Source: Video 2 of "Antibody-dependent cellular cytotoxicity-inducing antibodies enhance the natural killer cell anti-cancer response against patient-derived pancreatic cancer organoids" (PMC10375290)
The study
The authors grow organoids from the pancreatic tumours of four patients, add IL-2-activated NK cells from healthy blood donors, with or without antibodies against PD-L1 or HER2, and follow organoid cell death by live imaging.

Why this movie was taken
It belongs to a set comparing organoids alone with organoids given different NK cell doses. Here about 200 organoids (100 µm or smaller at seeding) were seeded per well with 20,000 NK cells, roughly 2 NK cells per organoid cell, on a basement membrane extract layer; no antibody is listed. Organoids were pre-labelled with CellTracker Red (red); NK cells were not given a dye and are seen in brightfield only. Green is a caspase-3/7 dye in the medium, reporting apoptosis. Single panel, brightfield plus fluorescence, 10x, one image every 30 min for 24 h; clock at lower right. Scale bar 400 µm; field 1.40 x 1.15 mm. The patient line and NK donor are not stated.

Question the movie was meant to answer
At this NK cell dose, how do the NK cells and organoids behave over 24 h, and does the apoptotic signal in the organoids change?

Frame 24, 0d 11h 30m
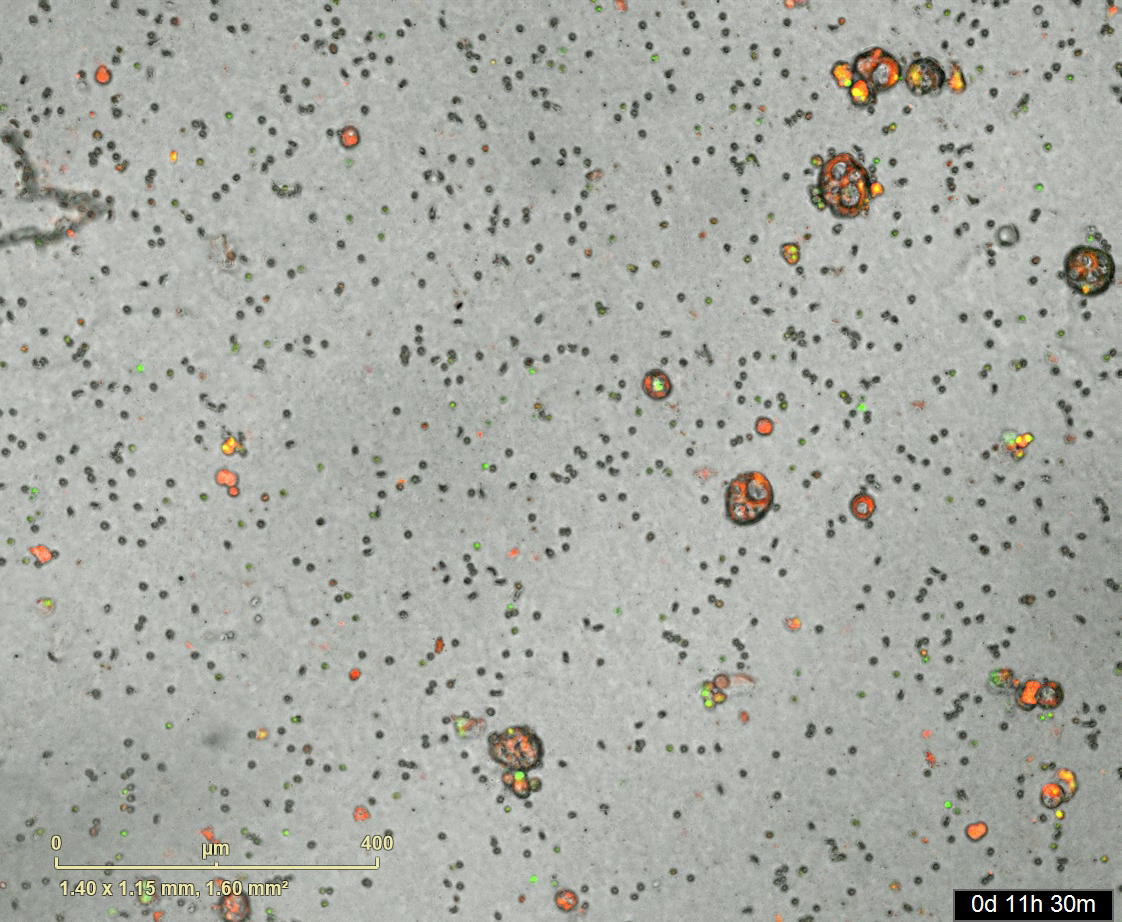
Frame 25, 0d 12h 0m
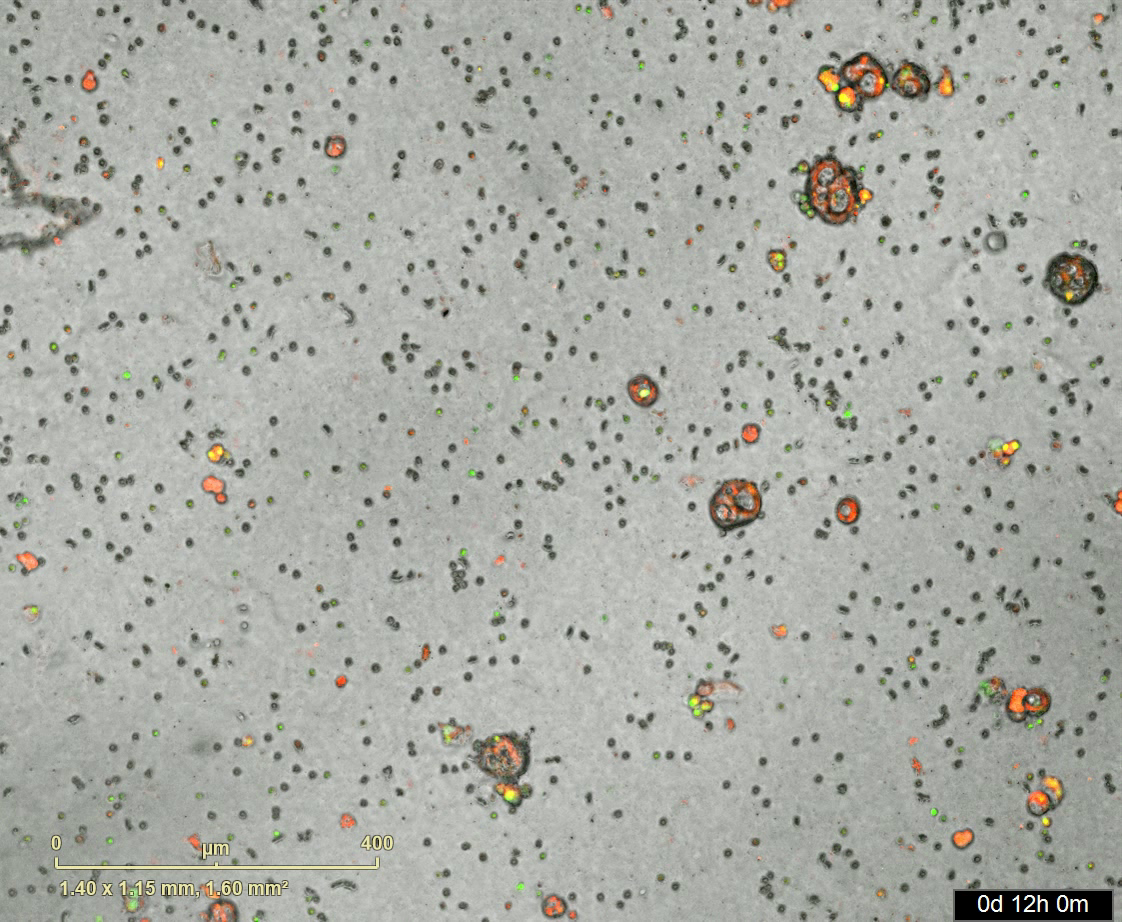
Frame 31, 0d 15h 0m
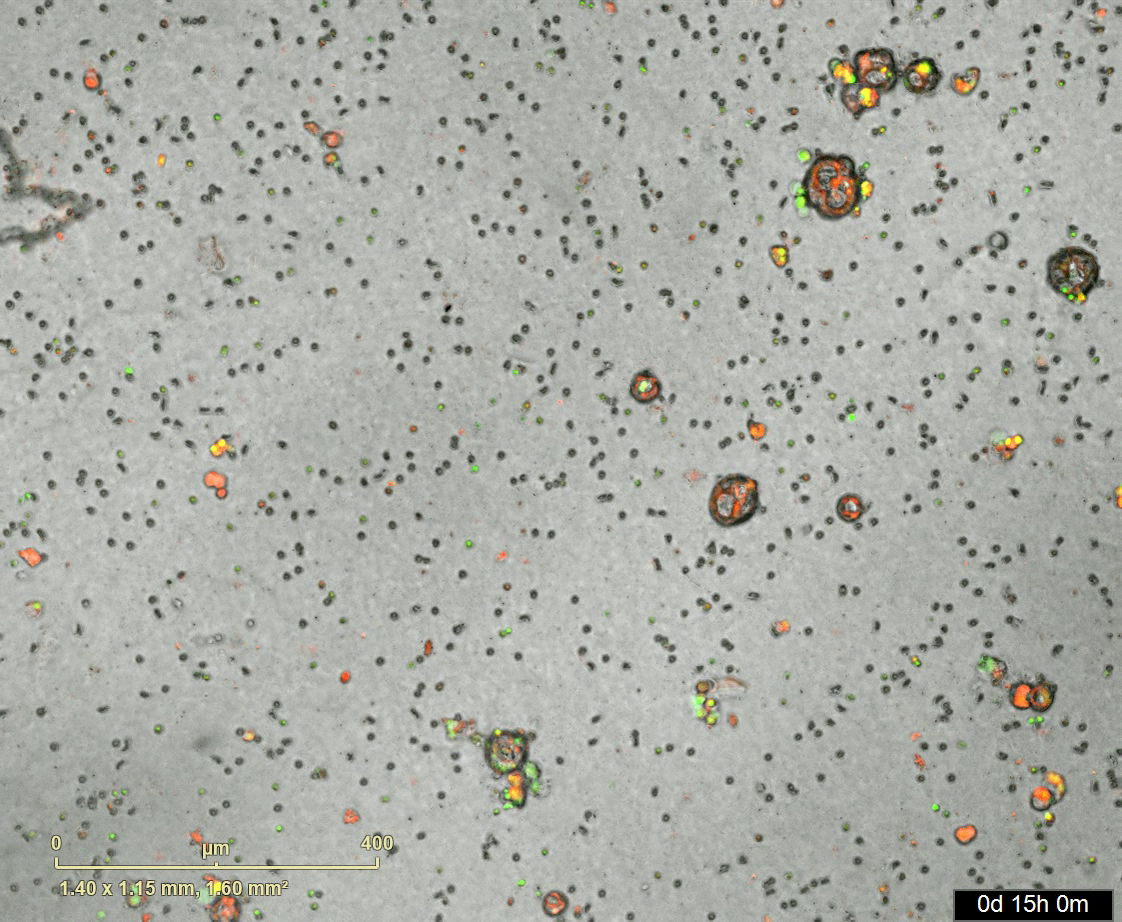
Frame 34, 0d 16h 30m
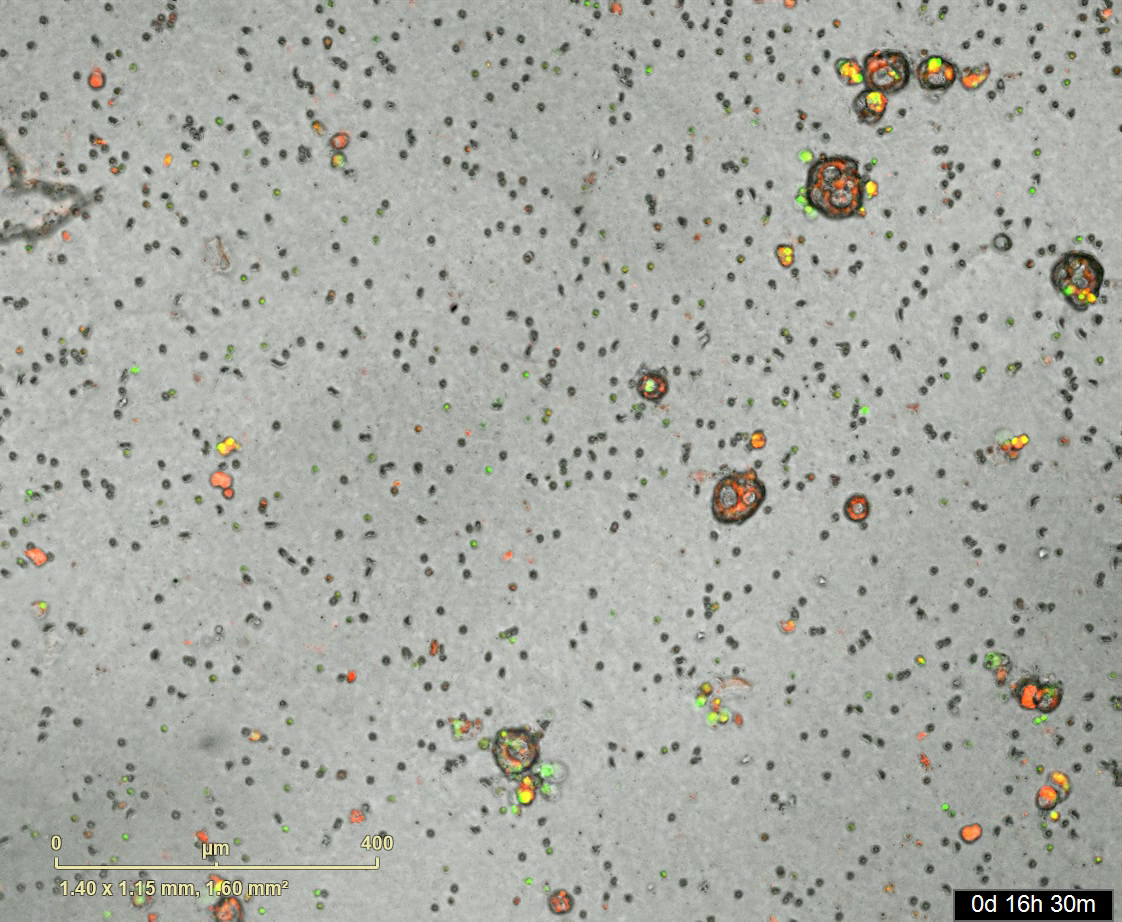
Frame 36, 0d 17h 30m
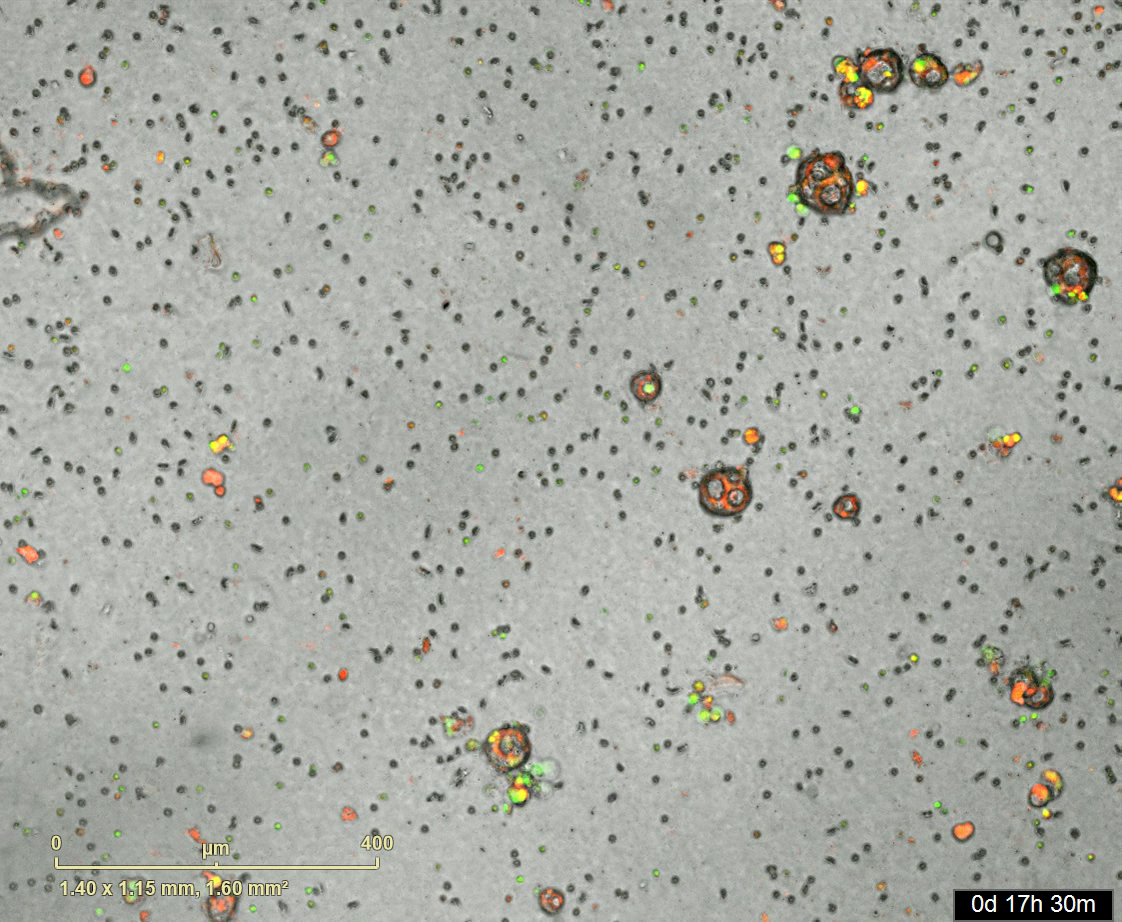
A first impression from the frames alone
An organoid loses its ring, shows it again, fills with dying cells and clears its centre. Seen: the ring is whole at 11 h with a caspase-positive body against the wall, lost at 11 h 30 min, back by 17 h 30 min, broken again by 19 h 30 min, filled with positive bodies from 21 h, and the centre is clear at 24 h. Known: epithelia can reseal around lost cells and extrude dying ones. Inference: repeated failure and repair of a surviving wall, with dying cells first shed inward and then expelled. The sequence makes a snapshot score of alive or dead misleading.

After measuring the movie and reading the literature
Organoid deflates amid killer cells, then reforms lumen
One hollow tumour organoid among natural killer cells suddenly deflated as dying cells came off one side of its wall, rebuilt a smaller hollow over about seven hours, and later filled with dying cells; whether its wall truly broke or the killer cells caused it was not tested.

What could not be tested comes first. NK cells are undyed, there is one focal plane and no leak dye, so neither a hole in the wall nor NK causation is shown. The available control is inconclusive: a clear collapse with a re-formed ring was counted in 2 of 28 organoids with NK cells (this one and one in Video 5) and 0 of 10 without.

A hollow organoid is a sealed epithelial bag under fluid pressure. The first reader saw one lose its ring, regain it, lose it, fill with dying cells and clear. The first cycle is in the pixels. Through frame 23 it is an intact ring, and a caspase-positive body then sits on its outer lower edge. Thirty minutes later lumen contrast has fallen from 48 to 11, radius from 27 to 24 px, red fills the centre, and red cells lie shed at that place. Field sharpness is flat and a wall spot stays put, so refocusing or large in-plane rotation is a poor account. The ring is complete again at frames 37-39 around a smaller body.

The second loss differs: radius does not fall, and lumen green climbs from 8 to 168 px. That reads better as a lumen filling with dying cells than as another rupture. Dying cells go outward first, then inward, the reverse of the reader's order. In the last interval lumen green falls to 23 px while outside green rises from 839 to 1001 px. This may be expulsion, but it is one image (frame 50 copies 49), outside green was already rising, and the centre stays grainy.

The Video 5 organoid shows green bodies on the wall, a one-frame collapse and the ring back within hours. Against a special role for NK cells, one of ten organoids without them shrank and re-expanded, with its ring intact. Against repair as the rule, other NK-treated organoids lost their lumen and did not regain it.

The paper reports that survivors keep expanding and shows one with dead material inside. Fig. 4B seems to crop this movie without this organoid. I found no collapse and return in Figs 1, 3, 4 or Supp. Figs 1, 2. Collapse and re-expansion of pancreas organoids is published (PMC7903752). What is left as new is the setting, in two organoids. Fast confocal stacks with a dextran dye and labelled NK cells would decide.

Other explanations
(a) Rotation or local defocus only. FOR: single plane, round body; one Video 1 candidate proved to be twin-lumen rotation. AGAINST: simultaneous shrinkage, inverted red pattern, shed cells, fixed wall spot, flat field sharpness. 15% for the first loss; about 45% for the final green disappearance.
(b) Spontaneous pressure-driven collapse, NK cells incidental. FOR: published in pancreas organoids without immune cells; one no-NK cyst in Video 1 deflated and recovered; 2/28 vs 0/10 shows no NK effect. AGAINST: shed cells at the side where the caspase body had been, same order in Video 5; the Video 1 cyst kept its ring and shrank just after seeding. 30%.
(c) Second ring loss is debris filling the lumen, not wall failure. FOR: radius unchanged, lumen green 8 to 74 to 168 px. AGAINST: red wall signal also became patchy. 75% for that step.
(d) Final green loss is dye fading or lysis. FOR: one image only. AGAINST: 145 px lost inside, 162 px gained outside in the same 30 min; this match is weak as outside green was already rising. 15%.

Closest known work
Nearest: PMC7903752 (opened), long-term imaging of mouse pancreas and human cholangiocarcinoma organoids: inflate, suddenly collapse, re-expand, modelled as shell rupture, leak and closure, also at 30 min intervals. Same: collapse and return. Left as new: it occurs in tumour organoids during NK co-culture, next to caspase-positive shed cells (2 organoids), with dead cells later inside the lumen.
PMC10375290 (source, opened): survivors expand after NK attack; sequence not described in what I read.
PMC11850476 (opened) and PMC13563877 (opened): time-lapse immune co-cultures of pancreatic cancer organoids scored by area, count, eccentricity; no lumen collapse and return in passages read.
PMC9079111 (abstract only): cell death opens permeability to the lumen, where dead cells are stained. PMC12807866 (abstract only): permeability lowers lumen pressure in pancreatic organoids.

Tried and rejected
First crop missed the organoid. First all-movie tracker gave no output; the faster one flagged contrast drops in every movie, NK-free included, from drift, rotation and neighbours, so its counts were not used as rates. Automatic centre slipped to the outside cluster at frame 49; late frames were re-measured with hand-set centres. Video 1 candidate at (346,375) was twin-lumen rotation, not collapse. A by-eye count on strips replaced my earlier reliance on chosen examples; it was not blinded, it shows the event is rare and it gives no NK effect. Rejected: 'repeated' failure and repair; 'dying cells first shed inward'; 'centre clear' in the optical sense.

